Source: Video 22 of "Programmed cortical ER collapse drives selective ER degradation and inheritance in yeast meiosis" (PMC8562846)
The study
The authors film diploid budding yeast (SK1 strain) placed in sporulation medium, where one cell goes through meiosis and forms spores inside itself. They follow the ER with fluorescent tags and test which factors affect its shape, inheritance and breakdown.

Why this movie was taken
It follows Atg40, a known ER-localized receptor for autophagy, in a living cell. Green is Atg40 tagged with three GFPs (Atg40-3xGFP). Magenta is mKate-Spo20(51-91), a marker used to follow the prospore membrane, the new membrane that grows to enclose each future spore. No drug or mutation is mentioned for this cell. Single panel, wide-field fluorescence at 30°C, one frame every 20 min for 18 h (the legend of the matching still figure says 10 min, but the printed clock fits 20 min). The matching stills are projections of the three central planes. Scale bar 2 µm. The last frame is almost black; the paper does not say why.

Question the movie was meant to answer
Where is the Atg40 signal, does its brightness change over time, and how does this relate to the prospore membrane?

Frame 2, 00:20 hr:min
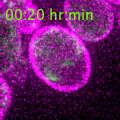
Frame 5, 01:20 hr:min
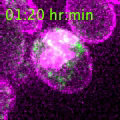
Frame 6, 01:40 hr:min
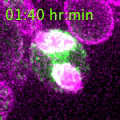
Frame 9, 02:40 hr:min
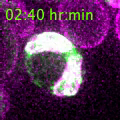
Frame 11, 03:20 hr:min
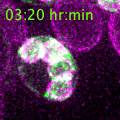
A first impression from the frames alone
Atg40 is polarised toward the facing sides of both groups, then spreads over their outer ends within about 20 min. Frames: at 01:40 Atg40 forms a band between the two Spo20(51-91) groups and overlaps their facing sides, while the outer end of each group is probe-rich and Atg40-poor. By 02:00 Atg40 overlaps most of each group. Known: prospore membranes start at outward-facing spindle pole bodies and their open mouths carry a leading-edge coat. Inference: Atg40-bearing ER may first be held at the mouths and later enter or wrap the prospores. This suggests a timed gate rather than simple exclusion. The outer ends lacking Atg40 also argue against strong mKate bleed-through into the GFP channel at this time. Overlap in projected light remains the main alternative.

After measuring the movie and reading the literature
Autophagy receptor marks collapsed ER between forming spores
In the one cell filmed, the Atg40 band between the two pairs of growing spore membranes is real, and in the one comparable cell a general ER marker forms a similar band and inward gradient, so it most likely shows the ER collapsing inward rather than a gate for Atg40.

What is missing comes first: no cell carries Atg40, a general ER marker and the membrane probe together, and there is one Atg40 cell. A gate at the cup mouths therefore cannot be tested directly. The indirect test favours ordinary ER geometry for the band, but did not reproduce the fast spread.

In the last meiotic division, cup-shaped membranes grow around four nuclei. At 01:40 Atg40 is weaker on the outer quarter of both membrane groups (0.63 and 0.40 of the inner quarter), with a bright band between them (2 of 2 groups). Rotating the axis puts the minimum 45 and 15 degrees from inward, so 'facing' is approximate. By 02:00 the ratios are 0.91 and 0.74. Part of this is display: the inner quarters are clipped. Part is probably real: the lower outer quarter rises from 92 to 165 almost unclipped, and boosting frame 6 does not reach frame 7. The group axis also swings, and its poor zone looks like a nucleus. 'Probe-rich' outer ends are not shown, because magenta is flat and saturated.

In Video 2, GFP-HDEL marks all ER beside the same membrane probe. A band lies between the groups, and 16 of 16 group measurements over 70 min show the inward gradient (0.56-0.87). Video 1 shows ER between the nuclear pairs. So the band and gradient do not need Atg40-specific behaviour. Each comparison is one cell.

Two measurements speak against full equivalence. HDEL does not flatten during the first 60 min, whereas Atg40 does within 20-40 min, and Atg40's 0.40 is below every HDEL value. Different stage, a nucleus in the projection, rising Atg40 and clipping could cause this; an Atg40-specific early bias is not excluded. Bleed-through checks were mixed: green under magenta was higher in frame 5 (134 v 58) and tracks magenta in neighbours, but the saturated plasma membrane was dark in green in frames 3-4 and the band lies where magenta is low.

The source describes ER collapsing to the area bounded by the four nuclei and then being inherited. Fig. 6E shows this Atg40 cell with the bridge at 02:20; Fig. 1C and 1G show ER geometry, and Fig. S2A collapsed ER in z. The 01:40 and 02:00 frames are not plotted. The nearest gate-like case, nucleoporins outside the membranes, differs because Atg40 already overlaps both groups at 01:40, although overlap in projection is not proof of entry. What is left as new is one cell's early polarity and flattening.

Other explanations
1. Atg40 more inward-biased than bulk ER at first, equalising faster, for example through new Atg40 synthesis (about 10%). For: 0.40 v HDEL minimum 0.56; Atg40 flattens while HDEL does not for 60 min; cell green is rising. Against: clipping, nucleus-like hole and axis swing in the lower group; 1 cell each.
2. Timed gate at the membrane mouths (about 4%). For: at 02:20 the band lies near the mouths in Fig. 6E; outer signal rises. Against: HDEL shows a band too; green already overlaps both groups at 01:40 (projection, so not proof of entry); patch still outside at 02:40. No leading-edge marker or bleaching, so not testable here.
3. Saturation and projection alone (about 3%). For: gain x3 on HDEL lifts ratios to 0.77-0.98. Against: the lower outer quarter rises 92 to 165 almost unclipped.
4. mKate bleed-through alone (about 1%). For: green under interior magenta in frame 5 is 134 v 58, plasma-membrane-side magenta pixels 62; green tracks magenta in neighbours (slope 0.24-0.35, rho 0.60-0.69) and in the lower group (rho 0.21-0.52), so some leakage is not excluded. Against: in frames 3-4 the saturated plasma membrane has green 15-18, and the band is where magenta is low.

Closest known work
Nearest: PMC8562846 (source; passages and figures opened). Same: ER collapse between nuclei and cups, Atg40 peak in collapsed ER. Left as new: only the 01:40-02:00 polarity and flattening of Atg40, in 1 cell, unexplained in detail.
PMC6711709 (opened, passages): nucleoporins held just outside prospore membranes, Don1 marking the boundary. Same geometry; differs in cargo, which stays outside.
PMC13720134 (opened, passages): Atg39/Atg40 in gamete rejuvenation; no polarity at prospore membranes in the passages read.
PMC10890087 (opened, passages): leading-edge ring review; no ER gate in the passages read.
PMC7335187 (not opened, abstract opening only): Atg40 assembly at autophagosomes.

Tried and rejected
Run: gain test for saturation (explains part); two-way split so V2 frames 18-21 could be measured after the groups merged (gradient persists, against my expectation of flattening); 24-axis control (inward is near but usually not at the minimum); bleed-through checks (mixed, leakage not excluded as a minor contributor). V18 gave no membrane relation. Not runnable: Atg40 with HDEL in one cell, full z-stack with membrane probe, leading-edge marker or mutant, bleaching, more Atg40 cells.

